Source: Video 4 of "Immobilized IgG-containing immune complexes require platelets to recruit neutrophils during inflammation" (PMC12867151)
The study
The authors examine how neutrophils and platelets behave in inflammation driven by IgG-containing immune complexes, using human and mouse cells in microfluidic channels and a mouse model of arthritis induced by injecting K/BxN serum.

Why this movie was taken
It is the arthritic, isotype-control-antibody condition of an intravital imaging set that also includes a healthy mouse and an arthritic mouse given an anti-PSGL-1 blocking antibody. The ankle joint vasculature of a living mouse was imaged 3 days after arthritis induction. The mouse carries the human FcγRIIA transgene and two reporters: neutrophils (Ly6g-Cre, tdTomato) are shown in red and platelets (CD41-YFP) in cyan. Vessel walls are not separately labelled. Single panel, 400x magnification. About 10 s of real time is played in slow motion (0.2x); the printed clock is min:s, running from 00:00 to 00:09. The file has 1000 frames. Scale bar 50 µm.

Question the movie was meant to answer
How do neutrophils and platelets move and behave, relative to the vessel and to each other, in the joint vasculature of an arthritic mouse?

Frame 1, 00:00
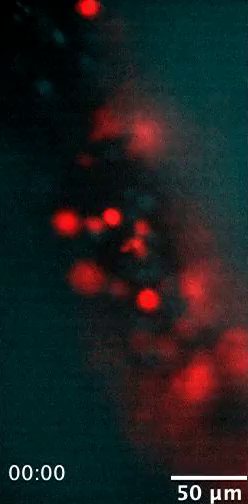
An inflamed ankle joint is recruiting neutrophils through its small blood vessels, three days after K/BxN serum. In this model, transferred IgG against glucose-6-phosphate isomerase forms immune complexes in the joint. FcγRIIA, a receptor that mice normally lack, lets this animal's neutrophils and platelets respond to IgG complexes as human cells do. In inflamed venules generally, PSGL-1 on neutrophils binds endothelial P- and E-selectin, so cells tether and roll before integrins arrest them; PSGL-1 also binds P-selectin on activated platelets, linking the two cell types. The isotype antibody should leave these contacts intact, providing the comparison for PSGL-1 blockade.

Neutrophils are already plentiful: several sharp, rounded tdTomato cells lie in and beside a darker band that is probably the lumen, though no wall is labelled, while blurred ones sit at other depths and some may be outside the vessel. One central cell or small cluster is irregular and lobed, which could mean a spread, adherent neutrophil or several touching cells. Platelets give only faint, scattered CD41-YFP spots, a few close to the central neutrophils; the broad haze is probably background, and no large thrombus is evident. A still cannot separate rolling from arrest, or binding from overlap in depth; movement over the next seconds should.

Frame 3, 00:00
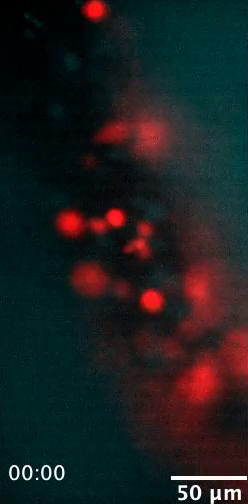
Most of these neutrophils are holding their places, which fits adhesion to the vessel wall or residence just outside it. The sharp rounded cells, the lobed central group and the blurred cells further along all shift together by 2–3 µm and keep their spacing, so the tissue moved (pulse, breathing or drift) rather than the cells rolling. This step lasts only about a fiftieth of a second, far too short to tell firm arrest from slow rolling.

One out-of-focus patch in the upper cluster looks more elongated and its brightest part lies about 3 µm further toward the central group. At this time step that would be well over 100 µm/s, much faster than typical selectin rolling, and the patch sharpens as it moves, so a change of focus over overlapping cells explains it better than a cell advancing. The neutrophil at the far upper end gains only a micron or two.

Faint platelet spots in the upper dark band appear displaced further, in the same general direction. If they are the same platelets, they are moving independently of the held neutrophils; no stable platelet–neutrophil contact is clear yet.

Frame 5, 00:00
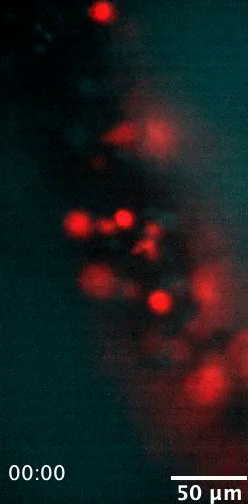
Blood is carrying platelets past neutrophils that stay put. Three small CD41-YFP spots in the upper dark band keep their triangular arrangement as they travel about 7–9 µm along it, relative to the neutrophils, in a fiftieth of a second, which is roughly 400 µm/s. Two larger, fainter spots seem to go roughly twice as far, probably because they lie in faster flow, though their identity is less certain. This supports the band being a perfused lumen, with flow toward the central neutrophils.

The neutrophils all shift about 5 µm sideways together and keep their spacing, so the joint moved as a whole. The lobed group keeps its shape, which suits a held cell or cluster.

The elongated neutrophil signal in the upper cluster moves with its neighbours and shows no advance of its own, so nothing there is travelling through the blood at this moment. No passing platelet is seen being captured by a neutrophil.

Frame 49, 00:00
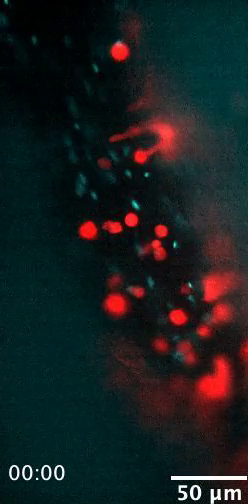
Neutrophils here are slowing down on the vessel wall at very different rates, as expected of a recruiting venule. Relative to neighbours that hold still, the round cell furthest upstream travels about 25 µm in roughly half a second, fast, then slower, then faster again. Three others advance about 12–18 µm the same way: the one leaving the hook-shaped cell and two below the central group. Such stop-and-go movement, well behind the blood, fits rolling on selectin bonds, probably via PSGL-1. The central cells barely move and the hook-shaped one stays put, so they may be arrested or outside the vessel.

Sharper focus now separates cells that had overlapped: a round neutrophil rolls out from the arm of the hook-shaped cell, and the lobed group is several cells. It also reveals more platelets.

Platelets stream downstream as short streaks. Several bright CD41 spots surround one dim, stationary neutrophil. Most change position from moment to moment, suggesting brief contacts, but one keeps the same place on its edge, as a bound platelet would.

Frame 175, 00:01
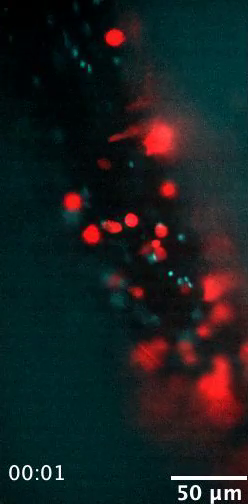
Blood delivers new neutrophils and the vessel brakes them. One that enters beside the lumen edge covers about 60 µm in roughly 0.2 s, then only 5–6 µm per equal interval, ending just upstream of the held central cells. This is what tethering looks like, probably PSGL-1 catching endothelial selectin. The earlier upstream cell bolts about 40 µm, brakes within 0.1 s just upstream of the hook-shaped neutrophil, and then rolls across it at about 10–20 µm/s without clearly stopping. Extra adhesion to that cell could slow it, although they could merely overlap in depth. Another follows from upstream.

Rolling is now well supported: the cell that left the hook and the two below the central group keep moving at roughly 20–30 µm/s, and one seems to join the downstream mass. Most central cells hold for over a second, consistent with arrest.

Platelets mostly stream past, but CD41 spots gather around the same dim neutrophil and at times form a partial ring. One spot keeps exactly the same place on that cell's edge throughout, which makes sustained platelet–neutrophil binding likely, while the others in the ring shift or are replaced.

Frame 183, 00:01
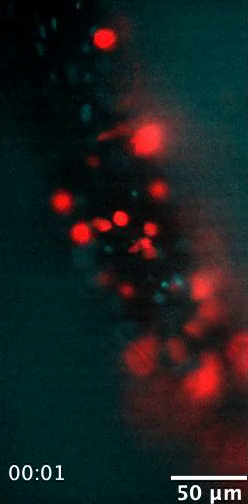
Blood is sweeping platelets past neutrophils that the vessel holds back. Over roughly a tenth of a second, the neutrophils shift about 7 µm sideways almost as one, so the joint moved; any remaining motion is too small to score as rolling. Meanwhile, the lone platelet below the hook-shaped neutrophil covers about 20 µm in even steps, some 250 µm/s, and others upstream go further. Adhesion that resists this flow, through selectins and probably integrins, best explains held cells inside the lumen.

Platelet–neutrophil overlap often fails to last. CD41 spots at the upstream edges of two central neutrophils cross those cells and leave downstream, and a third slips off the lobed group. They probably pass above or below, or touch too briefly to bond.

Spots around the dim downstream neutrophil remain, keeping binding likely there. One bright platelet nears this group more slowly, gaining about 9 µm, perhaps braked by contact or in slow near-wall flow; capture is not shown.

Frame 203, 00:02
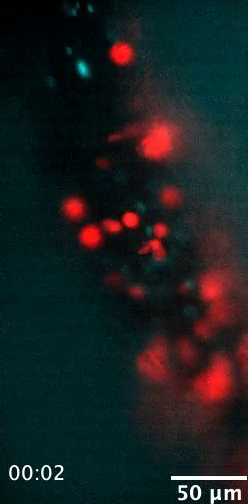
Neutrophils are rolling at different speeds beside others that stay held. Over about 0.2 s, after allowing for the joint's sideways shift of roughly 7 µm, the furthest upstream neutrophil advances steadily by about 10 µm (50 µm/s). Two cells flanking the central group advance about 4 µm each, near 20 µm/s, so not all the seemingly held cells were arrested. Those speeds suit selectin bonds breaking and reforming under flow, with PSGL-1 the likely ligand. The lobed group, hook-shaped cell and central round cell keep their spacing as the tissue moves briefly through focus, supporting adhesion.

Flow remains brisk: a bright CD41-YFP body, perhaps a small platelet aggregate or one bright platelet streaked by motion, enters upstream and moves at roughly 600 µm/s without being caught. Fainter platelets pass among the central neutrophils.

The ring of platelets around the dim downstream neutrophil has thinned, so most of those contacts were temporary. One spot remains faintly at its former place on the cell's edge when the tissue returns toward focus, which still favours binding there.

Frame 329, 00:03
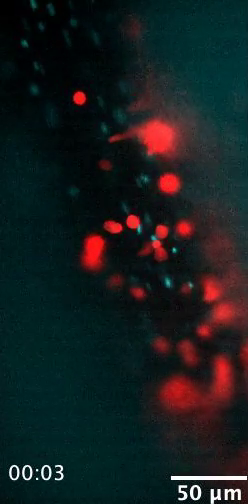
The vessel wall keeps catching and releasing neutrophils, and it brakes successive cells at the same place. The upstream cell bolts about 34 µm in the first 0.2 s, then brakes just upstream of the hook-shaped neutrophil, within about 5 µm of where the previous cell was caught after a similar bolt. It then rolls across the hook-shaped cell at roughly 25 µm/s. The cell already there emerges and rolls on at about 20 µm/s, so neither stops. A selectin-rich patch of endothelium could catch both, or the hook-shaped cell may tether others through L-selectin and PSGL-1, although depth overlap remains possible.

Two other neutrophils roll at about 20 µm/s. On the opposite flank, one catches a slower cell and their joint outline turns, as if it rolls around or over it. The central cells hold. A new neutrophil enters at about 170 µm/s, not yet braked.

The bright CD41-YFP body passes the lobed group at its earlier speed, then vanishes downstream uncaptured. One platelet spot stays at the same place on the dim downstream neutrophil's edge for over a second, supporting binding there.

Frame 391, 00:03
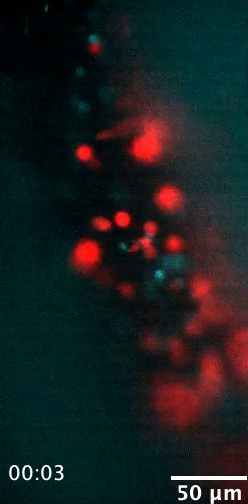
The wall brakes the newly arrived neutrophil almost completely. It enters at about 200 µm/s, drops to roughly 110 and then about 20 µm/s within some 0.3 s, and ends beside the tip of the hook-shaped neutrophil's process and a dim held cell. Such abrupt slowing fits selectin capture, probably through PSGL-1; those neighbours could also help catch it. Another neutrophil follows upstream at about 90 µm/s, briefly next to a CD41 spot, too briefly to call bound.

Two other neutrophils roll on at about 20 µm/s, and the cell over the hook-shaped neutrophil continues to emerge. The opposite pair's outline turns and becomes rounder, consistent with one cell rolling over the other, though late focus loss contributes.

Platelet contacts differ. Spots flank one rolling neutrophil only transiently, but one stays against the lobed group for about 0.3 s while others stream past, suggesting binding. The dim downstream cell also keeps its spot until the joint shifts about 8 µm and defocuses, hiding finer contacts.

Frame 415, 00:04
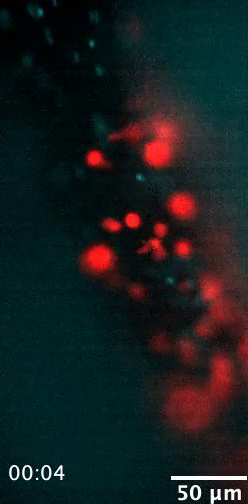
Rolling neutrophils keep creeping along the wall while held ones resist the blood. The joint moves through focus and back over about 0.24 s. Against the fixed spacing of the central round cell, its left neighbour and the lobed group, the cell leaving the hook-shaped neutrophil and the one downstream of it each gain about 5 µm (20 µm/s). The newly braked cell slows further to about 10 µm/s and edges along its dim neighbour, suggesting more bonds now hold it. The opposite pair is similarly slow.

One small neutrophil upstream speeds to roughly 400 µm/s with a CD41 spot beside it. Their shared travel could mean a bound platelet, but both are lost as focus fades, so capture is unproven.

Other platelets pass at 200–300 µm/s, including one beside the dim downstream neutrophil. When focus returns, the lobed group's spot is gone, so that contact was temporary. The dim downstream neutrophil instead regains its spot, faintly, at the same place on its edge while the passing platelet moves off, which favours a platelet bound there.

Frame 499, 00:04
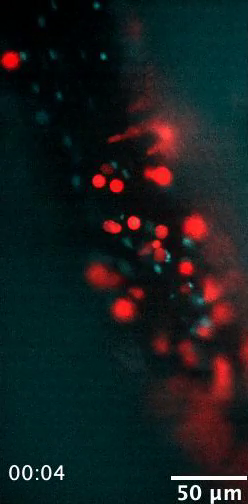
The vessel wall is sorting neutrophils into held, rolling and newly caught cells. Over about 0.8 s the central round cell, its left neighbour and the lobed group keep their spacing, while five others roll past at mostly 10–30 µm/s. The newly braked cell leaves its dim neighbour behind, so that stop was temporary.

On the opposite flank, the overlapping pair resolves: one cell breaks away at about 75 µm/s, then brakes to some 20–25 µm/s, while the other barely creeps. Losing and regaining selectin bonds would explain this. A fresh neutrophil entering upstream probably falls from roughly 600 to 125 µm/s beside the rolling cells, if it is the same cell in both positions. Another follows with a CD41 spot alongside, too briefly to call bound.

Most platelets stream past, but one CD41 spot keeps its place on the dim downstream neutrophil for about 0.7 s, as it has since early in the recording. Successive passing platelets would hardly reproduce that position, so binding there is likely.

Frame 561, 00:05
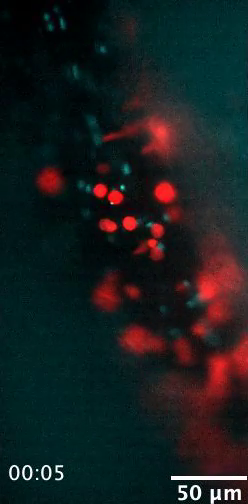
Adhesion is giving way and re-forming from cell to cell, while flow redistributes the neutrophils. The neutrophil that has rolled all the way from the hook-shaped cell pauses downstream of the lobed group for about 0.1 s, then is swept at about 200 µm/s into the downstream mass, so a slow roller can be released suddenly. The furthest upstream one creeps at about 55 µm/s, probably jumps some 55 µm in 0.1 s, then slows again. In flow chambers, a rolling neutrophil jumps forward when its membrane tethers break, and furthest when several break together (PMC4928115). The sharp pair rolls at 12–15 µm/s, and the barely creeping opposite-flank cell has resumed at about 20 µm/s. The central cells still hold.

A small CD41 spot travels around the edge of the leading sharp neutrophil, sweeping about 140° from its upstream to its downstream side in 0.4 s. The cell advances less than 6 µm meanwhile, enough to turn it only about 70° without slipping. The platelet is therefore attached or closely held, but probably creeps over the surface, unless the cell spins. The dim downstream neutrophil keeps its spot for another 0.6 s, even as the swept cell passes over it, strengthening the case for binding; a spot on the central round cell leaves quickly.

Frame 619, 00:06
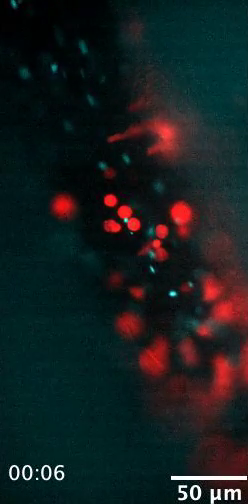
Several neutrophils keep rolling past held ones, and one now rolls into contact with a held cell that already has a platelet against it. Over about 0.6 s, allowing for the joint's 3 µm shift and brief defocus, the sharp pair opens up: its leader rolls at about 17 µm/s to touch the central round cell, while its partner lags near 12. On the opposite flank, a larger cell at about 26 µm/s catches a slower one. The upstream cell has settled to about 30 µm/s. The central cells and lobed group hold, supporting sustained adhesion.

A CD41 spot sits on the upstream edge of the central cell for at least 0.3 s, shifting only slowly, while the gap to the leader closes. It was there before the leader arrived, so it was not first stopped by trapping between them; it could be bound, perhaps through P-selectin and PSGL-1. By contrast, a bright platelet probably crosses the lobed group and leaves at a steady 130 µm/s, uncaptured. The dim downstream neutrophil has its spot at the same edge before and after defocus, again favouring binding.

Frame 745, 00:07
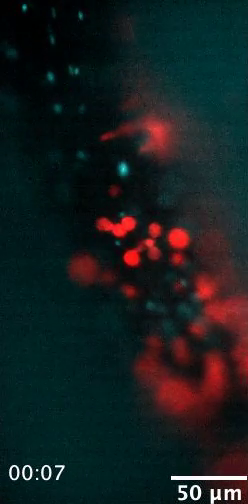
Rolling neutrophils are threading between held ones, and neighbouring cells seem to brake them as well as the wall. The leader crept at only 10–12 µm/s while touching the central round cell and its left neighbour, then jumped about 13 µm in 0.2 s as it cleared them and rolled on at 30–40 µm/s. Homotypic L-selectin–PSGL-1 bonds could explain this, though crowding might suffice. Its partner takes the same gap without stalling, at about 12–27 µm/s, while the central cells hold.

A cell that seemed held has also let go. The dim neutrophil upstream of the central cells, which had crept less than 5 µm in five seconds, now rolls downstream at about 12 µm/s. Holding for seconds therefore need not mean permanent arrest. A larger, blurred neutrophil on the opposite flank rolls at about 35 µm/s, and two below it reach the downstream mass at 20–25 µm/s.

The platelet on the central cell slips round to its downstream side as the leader presses in, then leaves with the flow within 0.4 s, so its attachment was weak. By contrast, the dim downstream neutrophil keeps its CD41 spot at one edge for about a second, while other platelets stream past, until late defocus; that remains the best case for a bound platelet.

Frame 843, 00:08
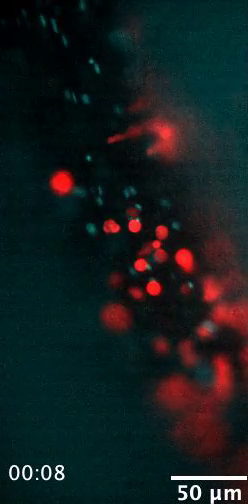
The wall catches a new neutrophil, loses it and catches it again. The cell enters upstream at about 270 µm/s, brakes to some 40 µm/s for over 0.2 s, then bolts about 65 µm in just over 0.1 s before slowing abruptly to tens of µm/s. That suggests a tether, probably PSGL-1 on selectin, that fails under flow, followed by new bonds further along the wall.

The former leader, past its crowded stretch, rolls at 16–26 µm/s, while its partner clears the gap and briefly reaches about 40 µm/s. The large blurred cell on the opposite flank passes a smaller held one at about 35 µm/s, so contact there does not stop it. A bright neutrophil on the near flank creeps at 13 µm/s onto a slower neighbour. The central round cell and its left neighbour hold despite a 4–5 µm joint shift.

The dim rolling neutrophil closes on the central cell from upstream. CD41 signal lingers between them for about 0.3 s, bound or trapped. Elsewhere a small platelet stops upstream of the central cells, away from any visible neutrophil, and holds for about 0.7 s, probably on the wall. The dim downstream neutrophil has its spot at the same edge before and after brief defocus, strengthening the case for binding there, while other platelets stream past.

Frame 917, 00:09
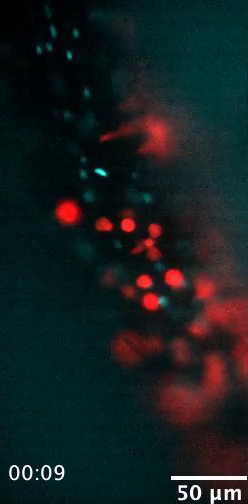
The vessel now appears to hold a platelet body directly, away from any visible neutrophil. A bright CD41-YFP body, about 8 µm long, arrives at some 400–600 µm/s, brakes within about 0.1 s just upstream of the central cells, and stays for nearly 0.4 s, moving little apart from the joint's shift. Its length suggests a small aggregate, or a stretched platelet. The smaller platelet already held beside it stays throughout, so this stretch of wall stops platelets repeatedly. Platelet GPIbα on von Willebrand factor, or an unlabelled leukocyte, could anchor them; on injured vessel walls, GPIbα–von Willebrand factor bonds let platelets stop and translocate against flow (PMC5021522).

Neutrophils keep rolling. The upstream cell and the large opposite-flank one move at about 30–35 µm/s, the former leader and partner at 13–18. The near-flank cell leaves its slower neighbour's outline and reaches the dim downstream neutrophil, whose CD41 spot persists until focus fades. Another neutrophil is seen upstream only briefly, apparently uncaptured.

The central cells hold. The CD41 signal between the central cell and its dim neighbour is soon lost, favouring brief trapping.

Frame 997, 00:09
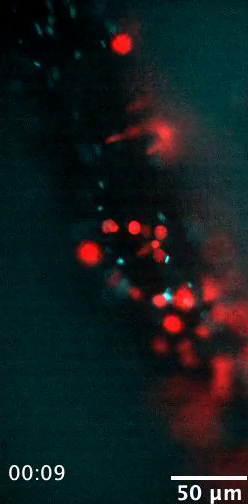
The vessel wall loses its platelets and slows another neutrophil. The bright CD41-YFP body keeps its place for another 0.4 s, over 0.8 s in all, then leaves at about 250 µm/s past the lobed group and is probably the signal now between two downstream neutrophils. The smaller platelet beside it lets go just afterwards, slides about 23 µm at some 100 µm/s with a pause on the way, and stops again just upstream of the central cells. These holds were therefore temporary, as expected if a few bonds, perhaps GPIbα on von Willebrand factor, fail and re-form under flow. Another CD41 spot creeps over the lobed group's edge at about 40 µm/s for nearly half a second, far slower than free platelets.

The new neutrophil enters upstream, falls from over 100 µm/s to about 45, then to some 13 µm/s well before the hook-shaped cell. This suggests capture into slow rolling by the wall itself, probably through PSGL-1 on selectin.

Beside the held central cells and lobed group, one neutrophil rolls at about 30 µm/s; three downstream move at 15–20, until the near-flank one suddenly speeds up. The dim neutrophil that stalled against the central cell moves on around it. The dim downstream neutrophil's CD41 spot stays put, again favouring binding.

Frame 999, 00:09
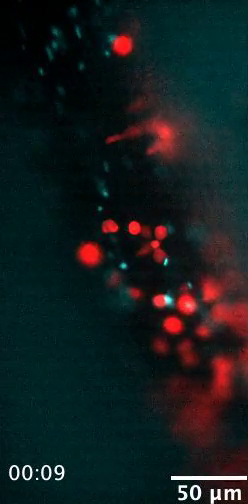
A neutrophil is breaking loose downstream while its neighbours stay on the wall. The near-flank cell moves another 2–4 µm in about a fiftieth of a second, more than 100 µm/s, so it has escaped slow rolling, probably because selectin bonds failed; a gap opens between it and the CD41-YFP body.

That body, probably the one that left the wall earlier, still slides about 2 µm along the neutrophil on its upstream side, which does not move. It is slower than it was in free flow, so contact is probably braking it, through P-selectin on PSGL-1 or the wall beneath, but whether it will be held cannot be judged.

The dim downstream neutrophil keeps its CD41 spot unmoved as the escaping cell passes it, further supporting binding. Another spot shifts about 2 µm along the edge of a lobed-group cell, and a small one just upstream of the central cells holds on its own, probably on the wall.

The newest neutrophil advances less than 1 µm, consistent with slow rolling, though this step is too short to prove it. The central cells do not move, so these displacements are not joint motion. Upstream platelets are rearranged, consistent with continued flow.

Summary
Three days after K/BxN serum, the joint vessel brakes neutrophils while the blood carries most platelets through. Endothelial selectins probably tether neutrophils through PSGL-1 in brief, renewing bonds, with integrins securing those that stay.

From 00:00 to 00:01, neutrophils arriving at hundreds of µm/s slowed abruptly, and several rolled at about 20–30 µm/s. Capture was reversible. At 00:00 and 00:02, two successive cells bolted and were caught again at the same place; at 00:05 a rolling cell was swept away; at 00:08 a new arrival was caught, lost and recaught. The lobed group and the central cell's left neighbour kept their places within a micron or two for about 10 s, consistent with firm adhesion, while the central round cell slid about 5 µm. A dim upstream neutrophil crept less than 5 µm in five seconds, then rolled at about 12 µm/s. At 00:06–00:07 a rolling pair slowed, then passed between held cells.

Platelets mostly streamed past, typically at 340–490 µm/s. One CD41 spot kept the same place on a dim downstream neutrophil almost from start to finish. At 00:07–00:09 two platelet bodies held on the wall, for nearly 2 s and over 0.8 s, then broke free.

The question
Largely answered for motion. Many neutrophils roll at roughly 10–50 µm/s, some hold, and cells switch between free flow, rolling and pausing. The spaced frames show the lobed group retained at 00:01, 00:04, 00:07 and 00:09 while others change around it; the consecutive frames at 00:01, 00:03 and 00:08 show braking and release.

Most platelets pass uncaptured. A minority linger on neutrophils. The dim downstream cell's spot stayed put through repeated joint movements, so binding there is likely, though depth overlap with a platelet on the wall is not excluded. Without labelled walls, some held cells could be outside the vessel. The companion healthy and anti-PSGL-1 recordings show only occasional neutrophils, in line with arthritis and PSGL-1 promoting these behaviours, but each is a single, differently displayed vessel, so cause cannot be concluded from them.

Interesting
1. Two neutrophils bolted 30–40 µm through the same stretch of vessel and were both caught just upstream of the hook-shaped neutrophil, within about 5 µm of each other (00:00, 00:02). The wall may carry fixed selectin-rich and selectin-poor patches, or the hook-shaped cell may catch others through L-selectin and PSGL-1. Confidence is moderate for the shared place, low for the cause. Label the endothelium and selectins, image in depth and block L-selectin.

2. Two platelet bodies stopped side by side away from any visible neutrophil (00:07–00:09). The smaller held for nearly 2 s, slid about 23 µm and stopped again; the larger probably reached a neutrophil downstream. Platelets might attach first to the wall and be passed to neutrophils. The stops are fairly certain; the larger body's later identity is less so. Track them in faster volumetric imaging with GPIbα or P-selectin blocked.

3. A CD41 spot swept about 140° around a rolling neutrophil in 0.4 s (00:05) while that cell advanced enough to turn only about 70°. The platelet probably slid over the surface, or the cell spun about another axis. Confidence is moderate for the motion, low for the cause. Image labelled platelets and PSGL-1 on rolling cells in flow chambers.

